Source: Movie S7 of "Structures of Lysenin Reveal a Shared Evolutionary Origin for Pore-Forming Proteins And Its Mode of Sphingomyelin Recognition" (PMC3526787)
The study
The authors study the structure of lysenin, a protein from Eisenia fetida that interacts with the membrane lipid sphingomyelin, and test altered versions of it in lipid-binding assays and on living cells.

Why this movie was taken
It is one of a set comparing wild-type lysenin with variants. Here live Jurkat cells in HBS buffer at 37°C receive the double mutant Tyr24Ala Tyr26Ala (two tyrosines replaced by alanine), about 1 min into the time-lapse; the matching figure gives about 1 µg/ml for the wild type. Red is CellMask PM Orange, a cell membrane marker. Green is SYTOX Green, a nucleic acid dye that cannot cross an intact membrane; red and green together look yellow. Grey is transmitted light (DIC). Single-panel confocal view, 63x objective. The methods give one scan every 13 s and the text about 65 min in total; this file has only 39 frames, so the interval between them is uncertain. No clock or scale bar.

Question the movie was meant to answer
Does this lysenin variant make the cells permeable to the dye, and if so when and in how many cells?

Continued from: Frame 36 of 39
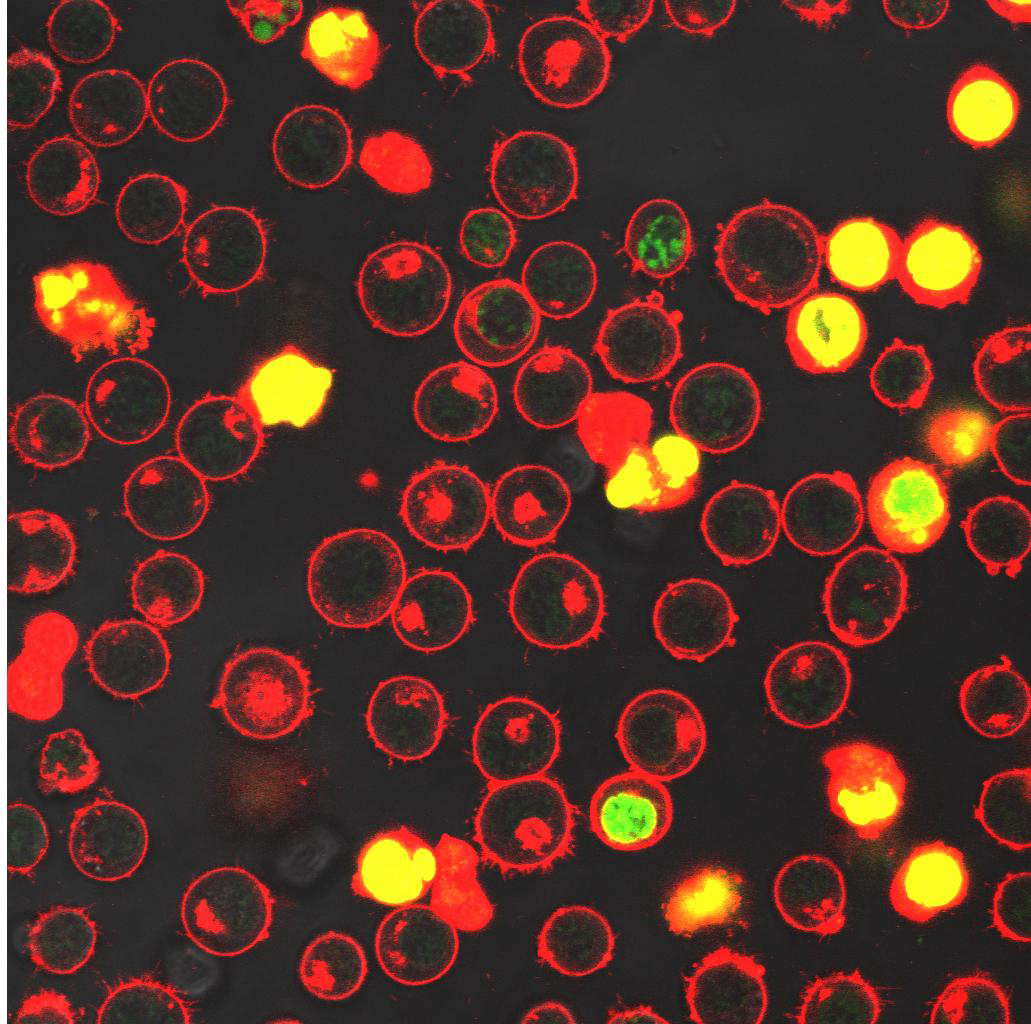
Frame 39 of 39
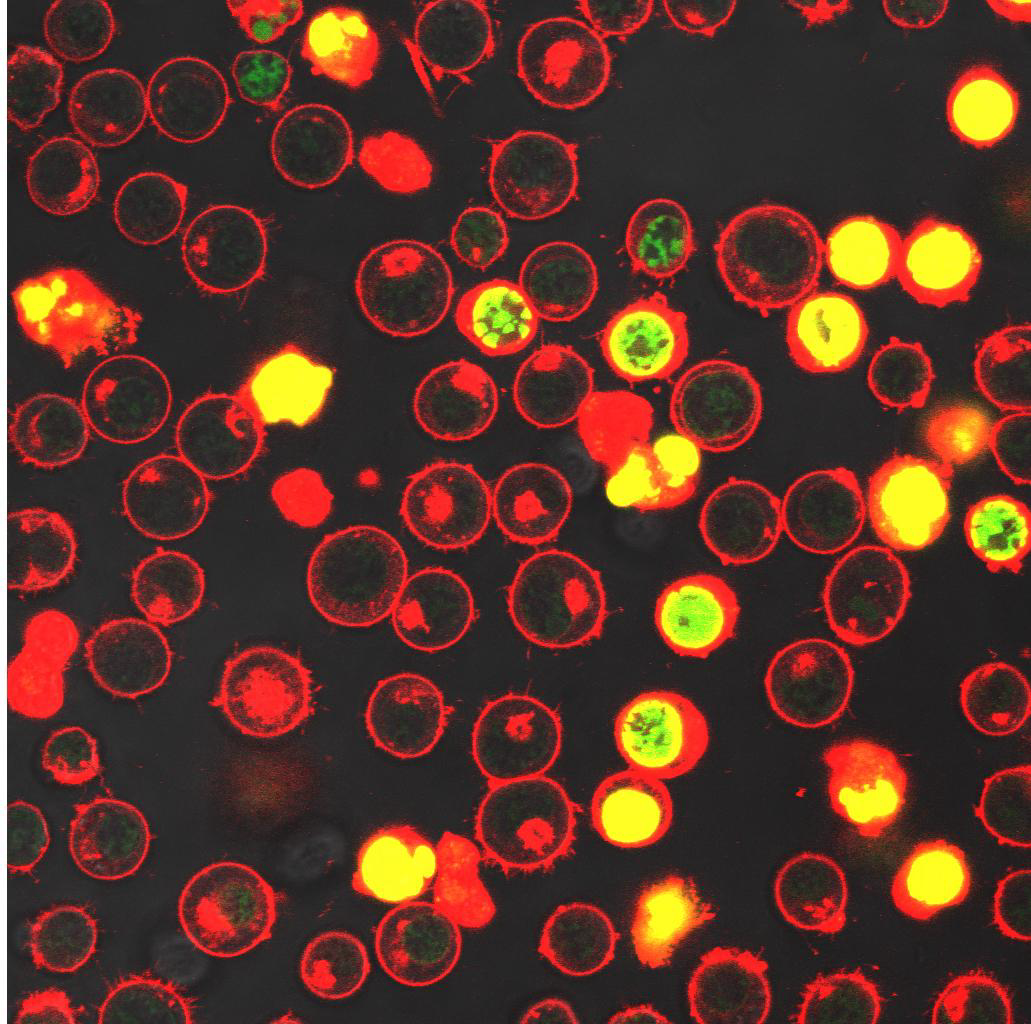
Permeabilisation is spreading faster: five more settled Jurkat cells lose their barrier in three scans, bringing the total to about fourteen. The central suspect fails first, so its inner rim and weak SYTOX were early leakage. A cell beside the central debris, about two cell widths away, and the partner of the earlier touching victim begin weakly and then brighten sharply; an isolated cell and one at the field edge follow. The intact cell between the two central victims still excludes dye, so failure does not simply pass from neighbour to neighbour. CellMask floods each cytoplasm while SYTOX stains nuclei in patches that fill in, probably as dye reaches less accessible chromatin.

At least three dye-excluding cells now show internal CellMask haze or an inner rim with faint SYTOX, the same signs the central suspect gave, and may be next: an isolated cell, one touching a CellMask-flooded remnant, and one touching the apoptotic corpse. Intact cells remain swollen, by a median of about 9% in radius since frame 11.

Rising failure after a long delay, with swelling first, favours residual pore formation, though cumulative light stress could also accelerate death. Most cells still exclude dye at the end. The mutant population is thus not fully protected, but permeabilisation is late and incomplete; attributing it to the toxin alone would need an untreated field.

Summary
In other work, wild-type lysenin binds sphingomyelin in the plasma membrane, assembles nine monomers and inserts a pore 1.6–2.5 nm wide inside (PMC4865846); Tyr24 and Tyr26 are among the residues that contact sphingomyelin in the monomer (PMC4823867). Here, SYTOX Green reports barrier loss by reaching nucleic acid, while CellMask shows the membrane and floods inside damaged cells. At frame 1 most Jurkat cells had closed, microvillus-bearing membranes; the few permeable bodies were already dead or dying. Intact cells held through frame 16 without widening; only two cells with abnormal chromatin gained dye, gradually and from the start.

From about frame 21 the dye-excluding cells began to swell, and the first settled cell failed at frame 21, about 4 min in at 13 s per scan, or about 34 min if the 39 frames span 65 min. A second followed by frame 26, four more by 31, three by 36 and five by 39. Most conversions were abrupt: SYTOX entered nuclei patchily, then usually saturated them as CellMask filled the cytoplasm. Late victims sometimes showed an inner CellMask rim and weak SYTOX first. Most cells still excluded dye at frame 39 (about 8 or 65 min).

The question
Yes, but late and in a minority of cells. About fourteen initially dye-excluding, settled cells converted, roughly a fifth of those visible; the corpses and apoptotic cell are excluded. Frames 1–16 show the delay, 21 and 26 the first two conversions, and 31–39 the acceleration. The rate was still rising at the end, so the final fraction is unknown.

The companion movies give the contrast. In the one that file order makes wild type, nearly nine in ten cells are SYTOX-positive by frame 4 and essentially all by frame 7. In three other variants about half are positive between frames 6 and 10. The double mutant is therefore the weakest of the five, if doses and intervals match, and its delayed swelling then dye entry follows the course seen in those variants. Residual pore formation is the best explanation, but no untreated field is available, so background or light-induced death is not excluded. The uncertain interval prevents firm timing, and dye entry cannot show which step the mutations impair.

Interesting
1. Twelve of the fourteen conversions lie in one half of the field, although the two halves hold similar numbers of cells (29 and 31 counted at frame 11). Swelling occurs in both halves, a little more in the half that fails (median 11% against 8% in radius), so the other half may be lagging rather than spared. Uneven toxin delivery could explain this; uniform light stress fits less well. I am confident of the asymmetry in this single field, but not its cause. Tiled imaging with labelled mutant, plus an untreated field, would test it.

2. Swelling comes before dye entry. Dye-excluding cells keep a constant radius to frame 16, then widen by a median of 3% at frame 26, 6% at 31 and 9% at 36–39, with sparser microvilli, and several later victims widened before converting. Corpses and remnants do not widen, which argues against focus. Companion variants swell faster and further before staining. Small-ion leakage driving osmotic swelling is probable, consuming microvillar membrane; spreading could contribute. Confidence in the widening is high, in its cause moderate. Z-stacks, calcium indicators and osmoprotectants would test it.

3. The presumed dividing cell never forms a visible furrow. Its two bands keep a constant spacing, and the cell shortens by about 15% to frame 16 instead of elongating, then becomes rounder as other cells swell. The bands fade, but so does every intact nucleus, so fading says little about chromatin. Division may have stalled, or the interval may be too short to see it advance. Confidence is low. A histone reporter, with and without mutant and at reduced light, would test this.

